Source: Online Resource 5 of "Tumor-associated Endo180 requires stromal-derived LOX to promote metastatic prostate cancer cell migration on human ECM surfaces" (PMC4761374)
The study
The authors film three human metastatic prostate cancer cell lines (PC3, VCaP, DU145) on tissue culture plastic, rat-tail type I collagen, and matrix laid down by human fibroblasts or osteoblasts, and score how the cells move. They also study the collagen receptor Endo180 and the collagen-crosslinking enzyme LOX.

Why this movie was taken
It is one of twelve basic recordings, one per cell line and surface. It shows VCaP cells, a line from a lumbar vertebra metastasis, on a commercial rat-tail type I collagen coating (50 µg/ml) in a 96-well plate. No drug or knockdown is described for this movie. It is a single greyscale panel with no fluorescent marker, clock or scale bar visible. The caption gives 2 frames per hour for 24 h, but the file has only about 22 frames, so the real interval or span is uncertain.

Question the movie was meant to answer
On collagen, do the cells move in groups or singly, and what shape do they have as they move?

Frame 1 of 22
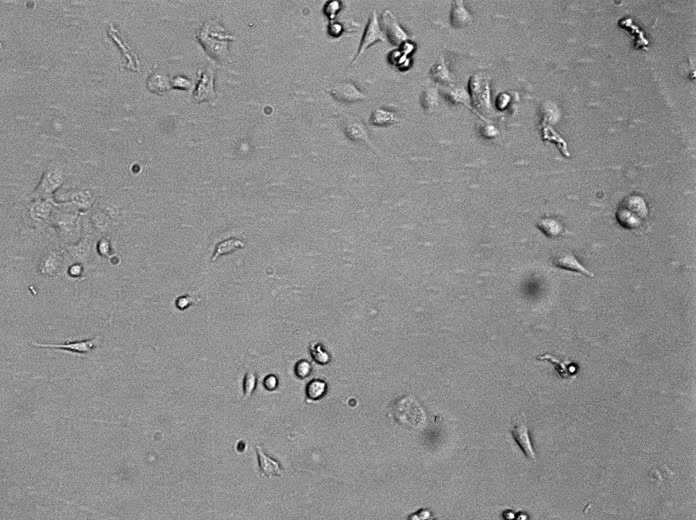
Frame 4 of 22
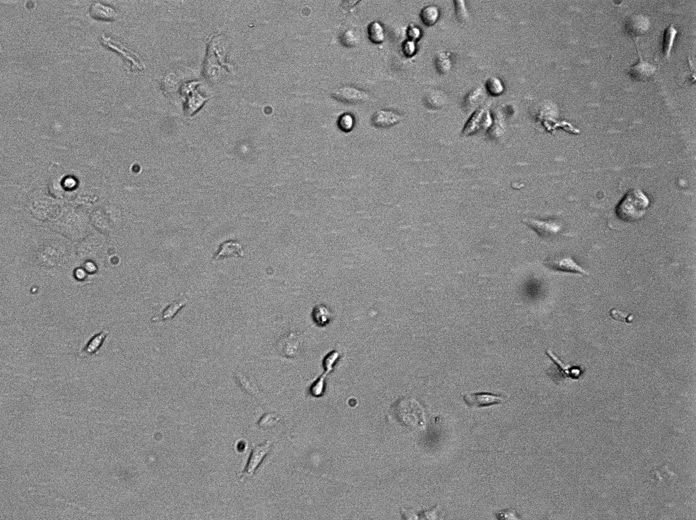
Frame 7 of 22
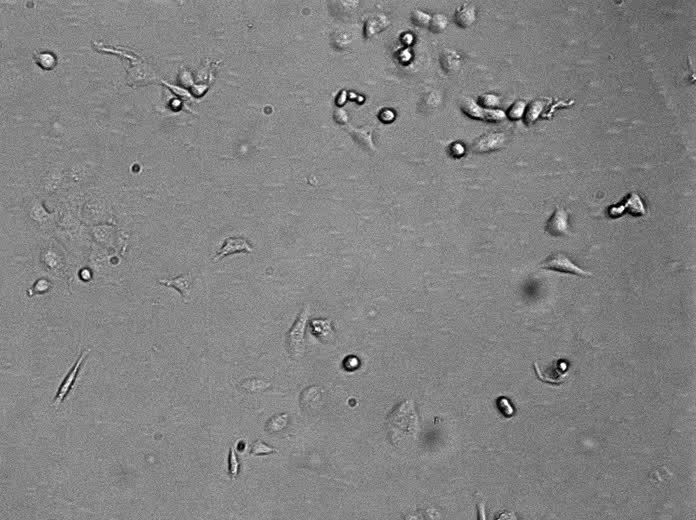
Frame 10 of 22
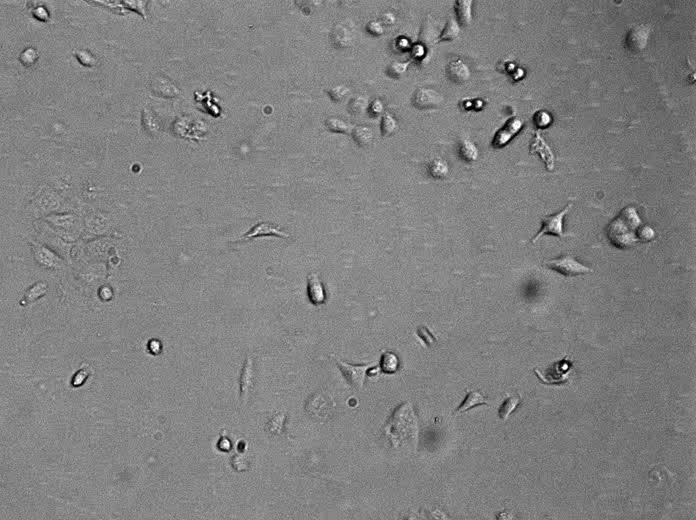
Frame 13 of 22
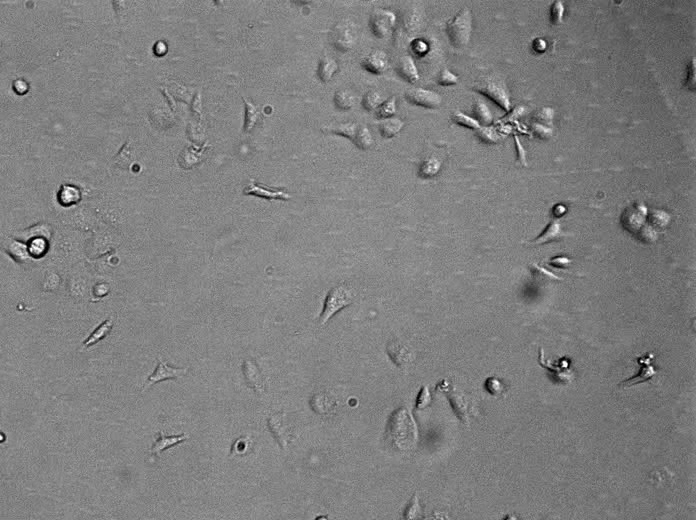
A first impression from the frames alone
A strongly ruffling surface persists near one site all movie and seems to pass to only one division product. Seen: a crumpled, ruffled body sits against a smooth cell in frames 1-9. In frame 10 it flattens below a round cell, and in frame 11 two small round cells lie at its tip. A ruffled cell then centres the rosette (12-14), contracts (15), ruffles on one side (16-18) and collapses (19). It gives way to two round bodies beside a ruffled fringe (20), then to one ruffled and one smooth spread cell (21-22). The notes treat these as separate episodes. Inference: one continuous, hyper-ruffling state may survive neighbouring divisions and its own, and be inherited unequally. In other cells, sustained ruffling reflects high Rac activity or poorly anchored lamellae. In frames 1-9 the ruffled part could be an appendage of the smooth cell, a separate cell, or a cell fragment that later re-spread. Identity across frames 10-12 is not certain.

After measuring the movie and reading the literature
Folded scrap beside dividing cells mimics inherited ruffling
In one film, a crumpled body lies outside its neighbours during one clear and one probable cell division, so it could be a carried scrap or a separate cell, and there is no good evidence that one daughter inherited a ruffling state.

The tests that could have secured a single persistent ruffling state came out weak. With a fair search, the folded site is the roughest in its zone in 16 of 22 frames but in none of 22 across the whole field. An automatic link agrees with the hand track in 19 of 22 frames but leaves it in frames 10 and 11, exactly at the first division. The body's area is not constant either: it drops in frames 21-22, and five masks are unusable. Continuity is therefore a judgement by eye.

What can be seen still argues against inheritance of ruffling. VCaP cells here become bright and round as they divide. In frames 1-9 a smooth cell has a crumpled body attached. The smooth cell rounds in frame 10, there are two small round cells in 11 and two smooth cells from 12. The crumpled body lies outside them in both 10 and 11. It did not behave like an edge the dividing cell pulls in, and neither daughter became the ruffled one.

Later, a spread cell bears folds (16-18). In 19 a dark lobed body lies beside a separate folded sheet; in 20 two round bodies lie by a folded fringe; in 21-22 there is one smooth and one folded cell. This is the only candidate unequal pair, 1 of 1. That the two are sisters is inferred.

Two other objects suggest how a scrap can look like ruffling: a small particle at lower right that seems to be dropped and picked up, and, on plastic, a free curl that seems to become a cell's folded tail. I did not count all such objects, so I give no frequency. Unequal inheritance was seen in none of five other movies, but they were not scored exhaustively.

A carried folded object is my preferred reading at about 0.5; a separate ruffling cell that later divides is close behind at 0.3; different surfaces in turn, 0.14; heritable ruffling, 0.05. Cause, composition and nucleus are untested.

The paper's Fig. 2a includes the cell without comment, and Figs 3-6 and S1 do not address it. The nearest opened paper shows membrane footprints of dying cells being grabbed by phagocytes. A large remnant staying with cancer cells through division would add to that, but this movie does not prove it. A nuclear dye with a membrane label, filmed every 1-2 min, would decide.

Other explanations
Separate living or sick ruffling cell that sits by division 1 and itself divides at 19-20: about 0.3. For: flattening in 10-11, apparently cell-like spreading in 15-18, two round bodies in 20. Against: folded sheet still outside the lobed body in 19 and the round bodies in 20. Needs a nuclear label.
Different rough surfaces in turn near this site: about 0.14. For: automatic link misses 10-11; low ratio in 12; other sites outrank the body in five frames. Against: auto link within 20 px in 19 of 22 frames.
Heritable hyper-ruffling state passed unequally: about 0.05. For: 1 of 1 candidate pair differs in 21-22. Against: the clear division gave two smooth daughters with folds outside both; no Rac, nuclear or lineage signal.
Imaging artefact: about 0.01 (drift <=1.3 px).

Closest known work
Nearest opened: PMC12528690 (passages): dying adherent cells leave sheet-like membrane footprints which phagocytes grab. Same: remnants handled by other cells. Differs: induced apoptosis, macrophages, about 2 um vesicles; no carriage through host mitosis in passages read. What would be new, if proved, is one large folded remnant staying with cancer cells through host division; this movie does not prove it.
PMC7671523 (passages): internalised nanoparticles often shared unequally at division; differs in being tiny, internalised and mainly modelled.
PMC7619237 (passages): non-rounding endothelial divisions keep protrusions and give unequal daughters; here the clear division rounds and the folds lie outside.
PMC4029798 (passages): Rac1 drives ruffling in PC-3; no inheritance passage found.
Searches of titles and abstracts gave no report of unequal inheritance of ruffling and no close match for carried debris.

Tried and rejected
Whole-field extremum detector: missed the obvious body; discarded. Hand-placed texture ranking: biased towards the body; replaced by a check. Constant-area test: failed, with five bad masks and shrinkage in 21-22. Automatic identity test: against continuity in 10-11, only weakly for it elsewhere. Drift and duplicate frames: excluded. Simple retractable appendage of the smooth cell: disfavoured, since the folds stay outside when it rounds. Rac mechanism and lineage: untestable here.

